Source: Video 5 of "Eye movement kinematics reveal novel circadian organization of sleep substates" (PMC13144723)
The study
The authors track swimming and eye movements of larval zebrafish over day and night, sort periods without swimming (at least 1 min) by their eye movements, and image neural activity across the brain in freely swimming larvae. QEM-1 is their name for quiescence with frequent, regularly spaced saccades of both eyes together.

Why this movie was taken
It is part of the brain-wide imaging of QEM-1. One example larva (5–8 days old) expresses a nuclear calcium sensor in all neurons (H2B-GCaMP6s or 8s; which one is not stated), filmed with a tracking microscope at 2 volumes/s. The 18 panels are slices through the same brain, dorsal to ventral, reading left to right and top to bottom. Colour is raw fluorescence change (ΔF, −100 to 100) relative to mean wake activity in the 2 min before QEM-1 onset: red above, blue below, white no change. Each time point averages 3 wake-to-QEM-1 transitions. The printed label gives the state and time in seconds, from −120 s to about 178 s; zero is taken to be QEM-1 onset. Scale bar 100 µm.

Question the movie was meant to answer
Does neural activity across the brain differ between wake and QEM-1, and if so where, when and in which direction?

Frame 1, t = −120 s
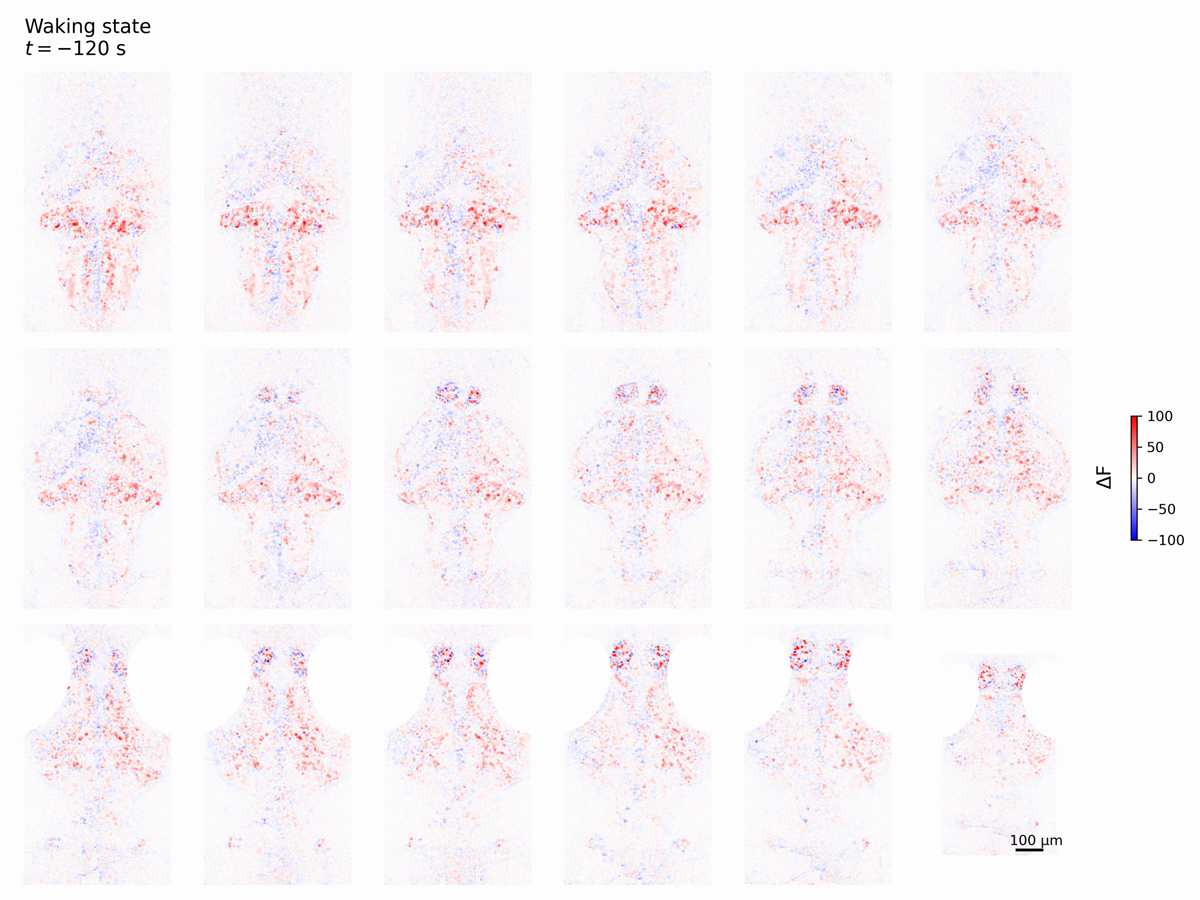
The system is the whole brain of a 5–8-day-old zebrafish larva, from the paired forebrain at the front through the optic tectum and cerebellum to the hindbrain. Every neuron carries a calcium sensor in its nucleus; firing lets calcium in, so nuclear fluorescence follows spiking, though smoothed over seconds. In other work, tectal neurons process vision, cerebellar granule cells receive sensory and motor signals, and hindbrain circuits drive both swimming and saccades. QEM-1 separates those two outputs, since the eyes keep making saccades while the tail is still. The experiment asks how activity across the brain changes when the larva enters that state.

The larva is now awake, two minutes before onset, and its neurons are unevenly active around their own waking average. The cerebellum stands out as a transverse band above that average on both sides, with longitudinal columns of dorsal hindbrain raised more weakly, possibly reflecting recent swimming. The tectum is mixed, with one side partly below average, while paired clusters at the front, probably olfactory or telencephalic, mix raised and lowered cells. With only three transitions averaged, single bouts or residual brain motion could produce some of this pattern; it shows wake fluctuation, not yet a state difference.

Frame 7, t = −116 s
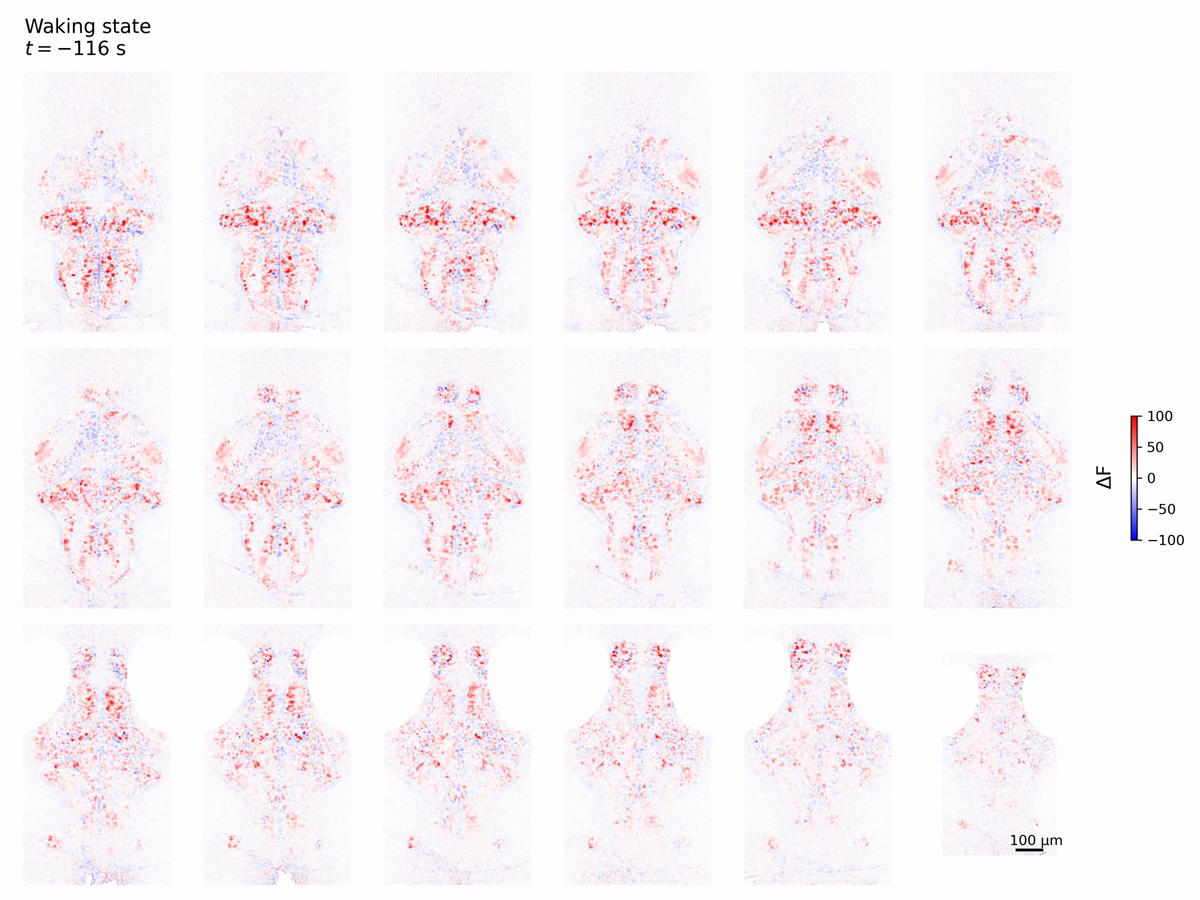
The awake larva's hindbrain becomes much more active over these four seconds, probably because it is swimming. Neurons in the paired longitudinal columns of the dorsal hindbrain, weakly raised before, now rise well above their waking average on both sides of the midline, and the rise reaches intermediate depths. In other work, columns here include neurons that drive swimming and hold posture and gaze, so a bout could recruit them together. Blurred edges and a blank notch at the caudal end also suggest movement in at least one averaged trial, though residual motion could add some signal.

The cerebellum stays high, so its activity outlasts a brief flicker. The tectum loses its one-sided dip: a lateral patch rises first on one side, then on both, while its midline cells stay low. These patches may reflect visual drive, but their diffuse texture is unusual for a nuclear sensor. Paired forebrain cells behind the frontmost clusters also rise.

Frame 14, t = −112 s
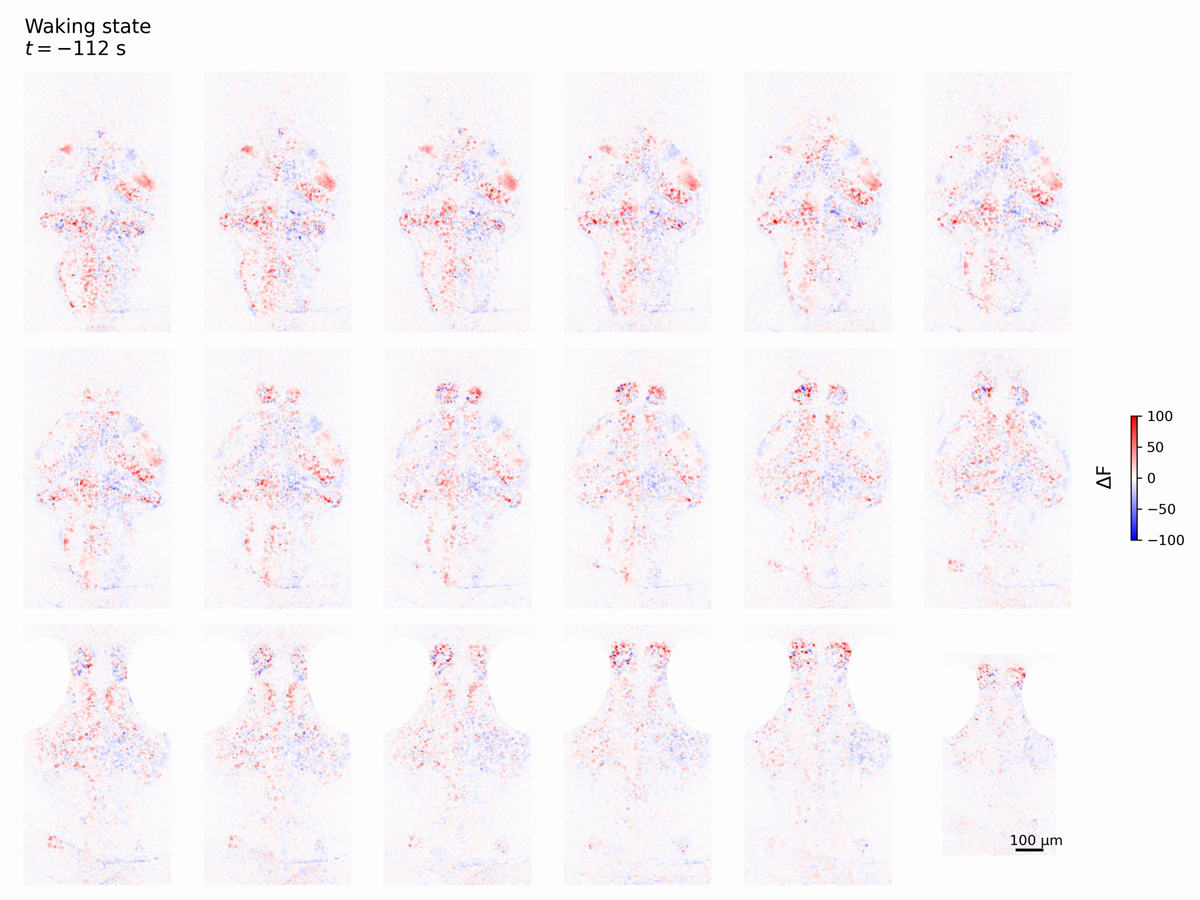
The awake larva's hindbrain switches from a burst shared by both sides to lopsided activity, probably because a turn or sideways gaze has followed the earlier bout. The split comes from one side switching off: by −114 s its dorsal column has lost most of its rise while the opposite column is still near its peak, and by −112 s that side of the cerebellum and hindbrain lies around or below its waking average, including at deeper levels. In other work, hindbrain populations on the two sides probably inhibit each other and bias turns toward the active side (PMC4841782), which could explain this split. A small lateral cluster beside the caudal hindbrain, possibly a sensory ganglion, is raised on the active side only.

The tectum on the suppressed side does the reverse: a cluster of its caudal neurons rises by −114 s and strengthens. Visual input from the opposite eye is one possible cause. This opposing change argues against simple dimming of one side, though roll or residual motion could contribute. Paired forebrain cells behind the frontmost clusters also quieten. With three trials averaged, one may dominate; this is still wake fluctuation.

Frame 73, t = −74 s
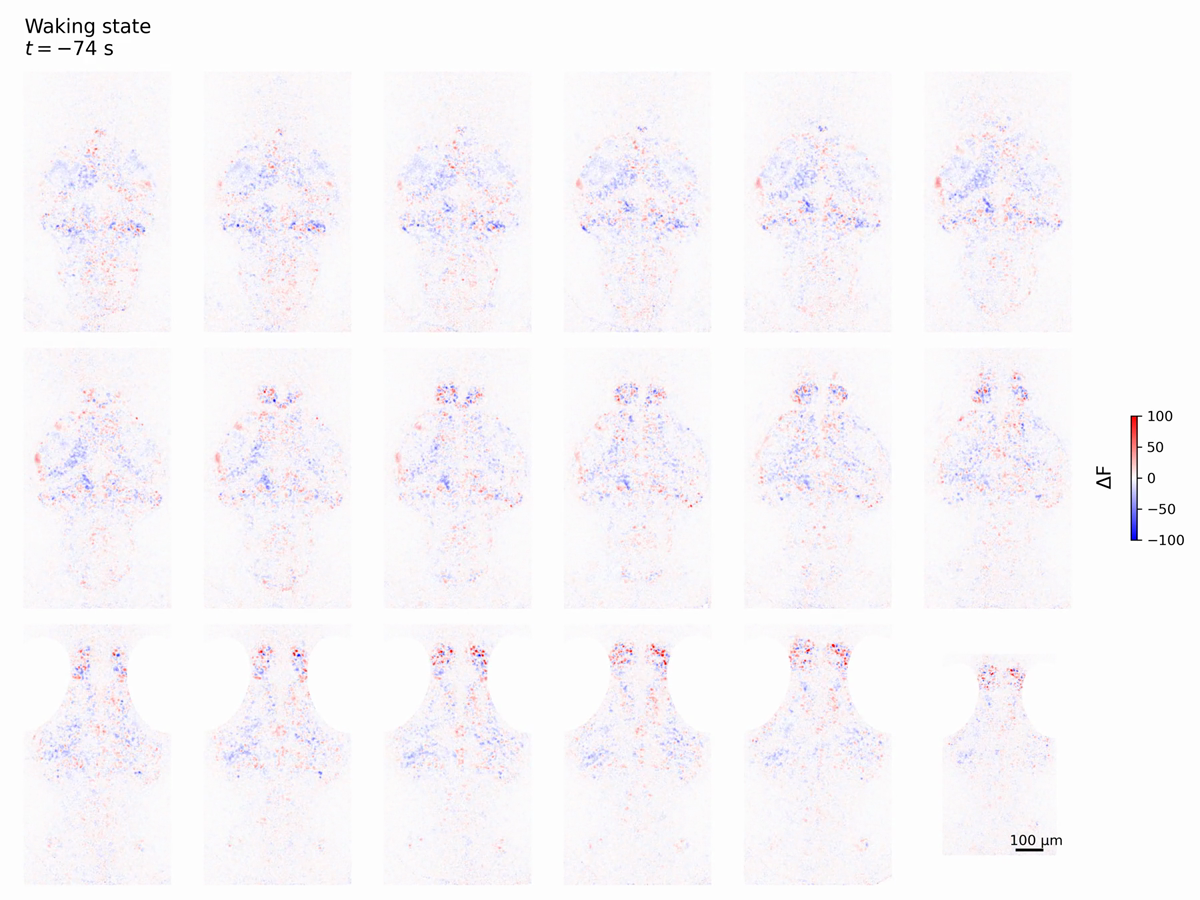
The awake larva's hindbrain loses its lopsided activity over about 20 s, and the imbalance then weakly reverses. The active side falls first, while the opposite cerebellum and hindbrain stay below their waking average, most clearly near −100 s. The two sides are even by about −92 s, and from −90 to −74 s the formerly suppressed side is slightly higher. In other work, a hindbrain population alternates between sides with a period near 20 s and sets gaze and turn direction (PMC5608914), so a similar circuit is possible here. Slow nuclear calcium decay probably prolongs the first imbalance, but would not explain the reversal. The small lateral clusters beside the caudal hindbrain change sides too: the raised one fades by −98 s and its partner is raised from about −96 to −84 s.

The tectum changes on its own schedule: rostral cells of one lobe rise at −94 s and most strongly near −86 s, a caudal group in the other lobe near −90 s, and that other lobe then falls below average from −80 s, perhaps as visual drive wanes. Paired frontmost clusters dip around −82 s and partly recover. Deep midline brainstem cells, low at −120 s, climb above average by −80 s, in this gap between bursts. The hindbrain ends near its average, without a brain-wide shift toward quiescence.

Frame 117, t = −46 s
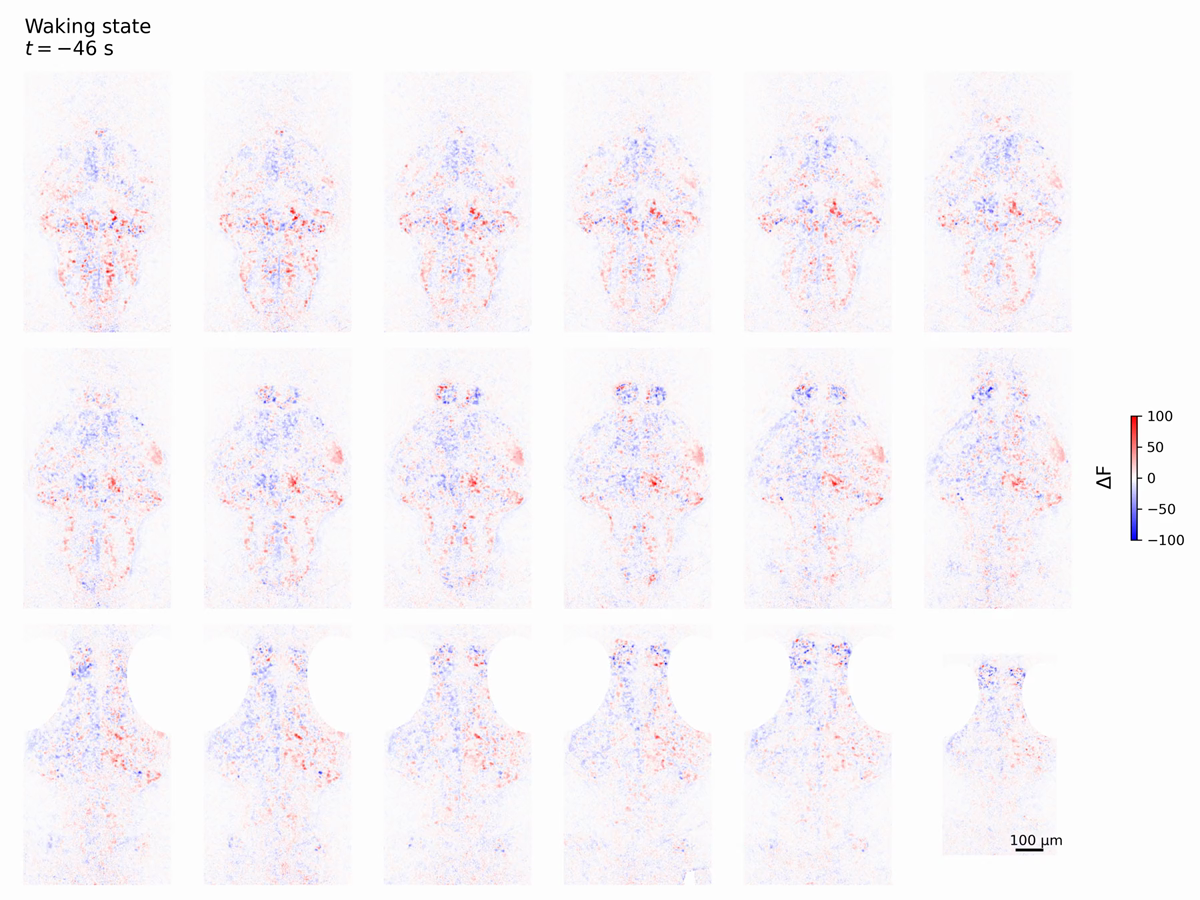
The awake larva's hindbrain and cerebellum switch on again between −48 and −46 s, as they did near −116 s, so another swim bout is the likely cause. In the gap their slow imbalance had flipped once more: from about −70 to −56 s the side active at −112 s was weakly raised, most clearly in a strip beside the dorsal midline at −68 s, while its partner lay below average. Now the dorsal hindbrain columns rise on both sides, while a paired cluster just in front of the cerebellum splits, one side up and its partner down. The deeper brainstem is lopsided in the same direction, toward the side that was low, which suggests a turn or gaze shift within the bout.

The tectum acts earlier. On the side opposite the later hindbrain bias, a diffuse lateral patch rises by −60 s, and discrete cells medial to it are strongest from −58 to −54 s. That pairing suggests visual input to tectal neuropil and its neighbouring neurons, although a nuclear sensor should barely report neuropil. A visually triggered turn is possible, but the roughly 10 s lag, a new lateral patch on the biased side at −46 s and the three-trial average make the link weak. Frontmost forebrain clusters, raised at −70 s, have dropped, with no sign yet of brain-wide quieting.

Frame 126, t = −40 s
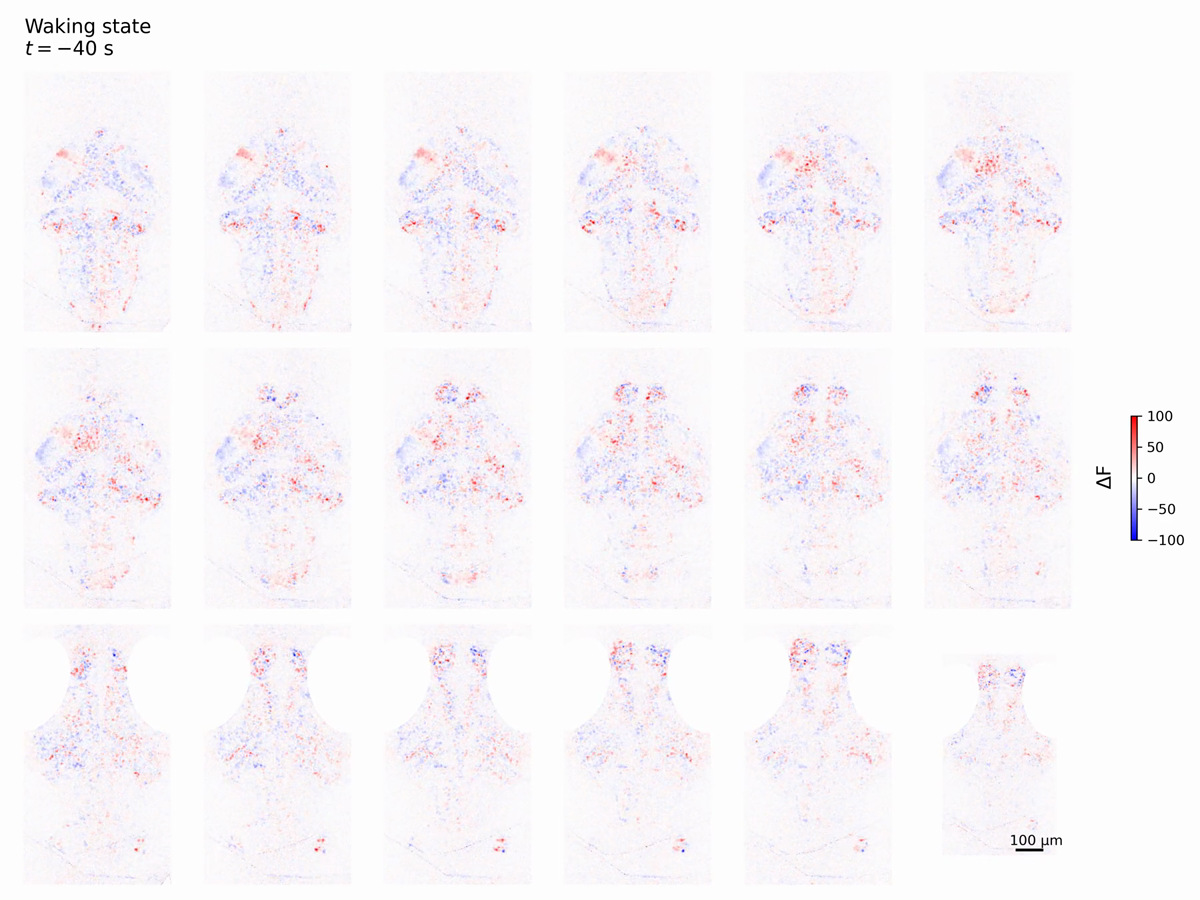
The swim-like hindbrain burst peaks near −44 s and then fades, while the tectum takes up a new pattern, probably because the bout has changed what the awake larva sees. By −40 s most dorsal hindbrain columns are near average and one side is slightly below, while the cerebellum's lateral ends stay raised.

On the side opposite the hindbrain bias, a diffuse rostral tectal patch appears by −42 s and discrete cells medial to it rise by −40 s. Its lateral tectum and the caudal-medial cell bands of both lobes fall. In other work rostral tectum serves the central, binocular visual field (PMC7550190), so a stimulus ahead is possible.

The small lateral cluster beside the caudal hindbrain, on the more active side, also rises from −44 s and persists, as its partner did beside the active side after −116 s; a sensory ganglion driven by self-motion or a turn could behave this way. Deep frontmost clusters become lopsided. Activity is redistributing, without brain-wide quieting.

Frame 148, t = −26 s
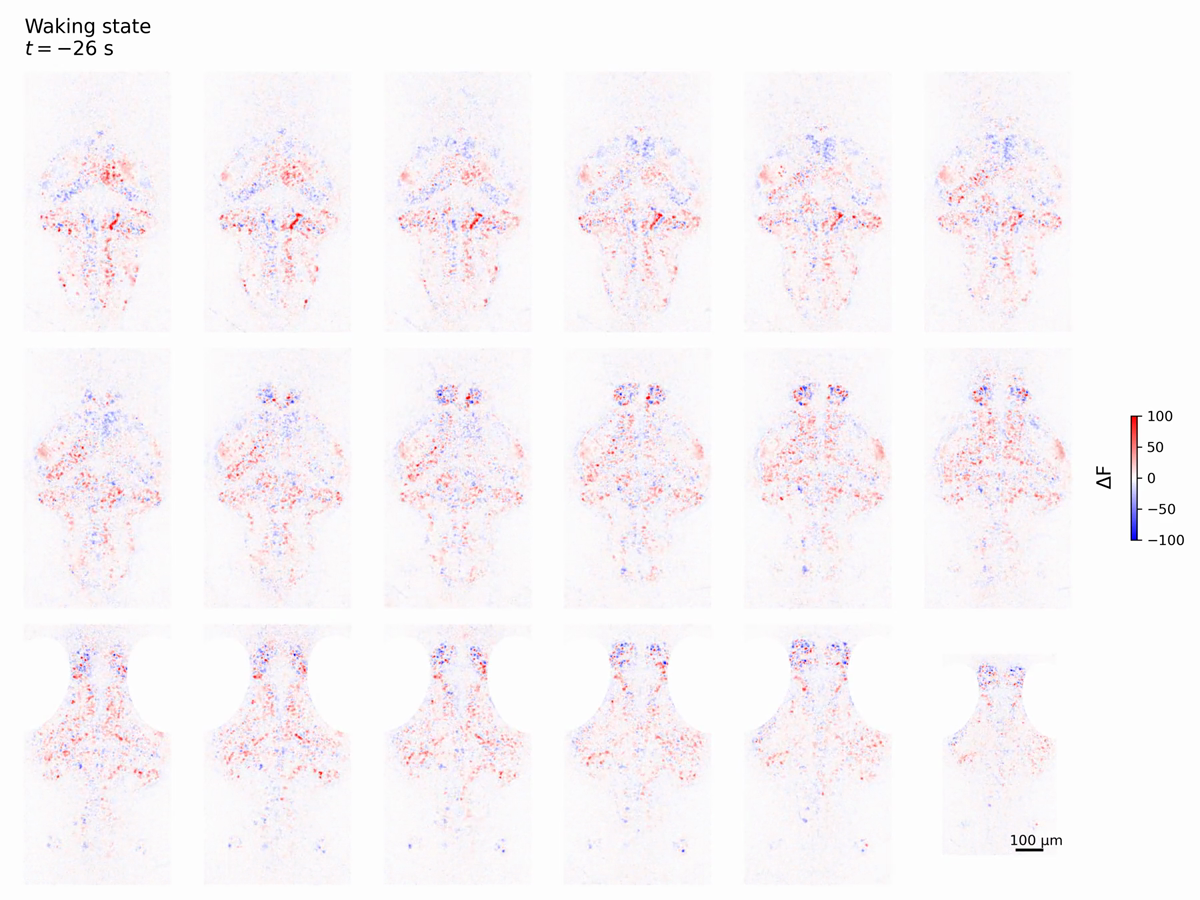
The awake larva's tectum appears to track something moving across its view, while its hindbrain passes through a lull and switches on again. In the lobe with the rostral patch, the active cells shift caudally by about 70 µm over about 14 s along the cell band beside the midline, and the diffuse patch reappears farther caudal and lateral. In other work, the tectum maps the visual field from front to rear in this order, so an object may be passing from front to back. Spontaneous activity or mixing of three trials could look similar. The other lobe activates a dorsal medial cluster from about −32 s, while its rostral cells beside the midline fall well below average.

Both dorsal hindbrain sides dip below average by −32 s, then rise by −26 s along with deeper brainstem, probably in another bout. A compact oblique row of cerebellar cells on one side stays high throughout the lull, so it does not simply follow the hindbrain. The supposed sensory ganglion fades. The hindbrain dip reverses, so it is not yet quiescence.

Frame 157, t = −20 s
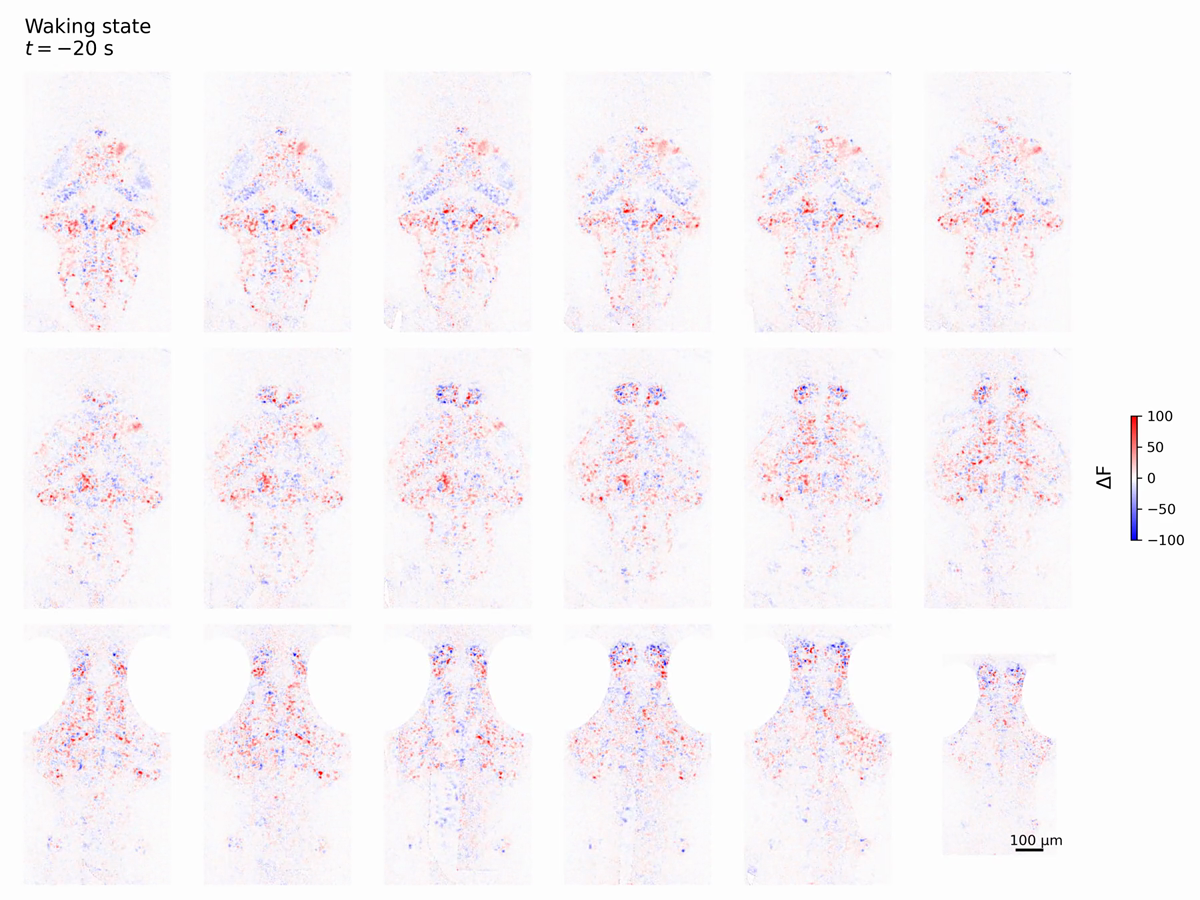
The awake larva's hindbrain completes another swim-like burst, and the tectum again takes up a new pattern afterwards, as it did near −40 s. The dorsal columns peak around −24 s, more strongly on one side, then become weaker and more even. Deep midline brainstem cells do the opposite, falling well below average at the burst's peak. On the side opposite the hindbrain bias, the cluster just in front of the cerebellum rises at −24 s and outlasts the burst, while its partner stays low; turn- or gaze-related activity would fit, but its identity is unclear. The oblique cerebellar row strengthens and fades on the biased side, so it may follow the hindbrain more than I suggested.

By −20 s, the first tectal lobe has lost its lateral patch and much of its active cell band. The other lobe has lost its dorsal medial cluster and gained a diffuse rostral patch, and its rostral cells beside the midline recover. A self-generated change of view is likely, which weakens the passing-object account, though motion could contribute. The cerebellum stays raised, with no general quieting.

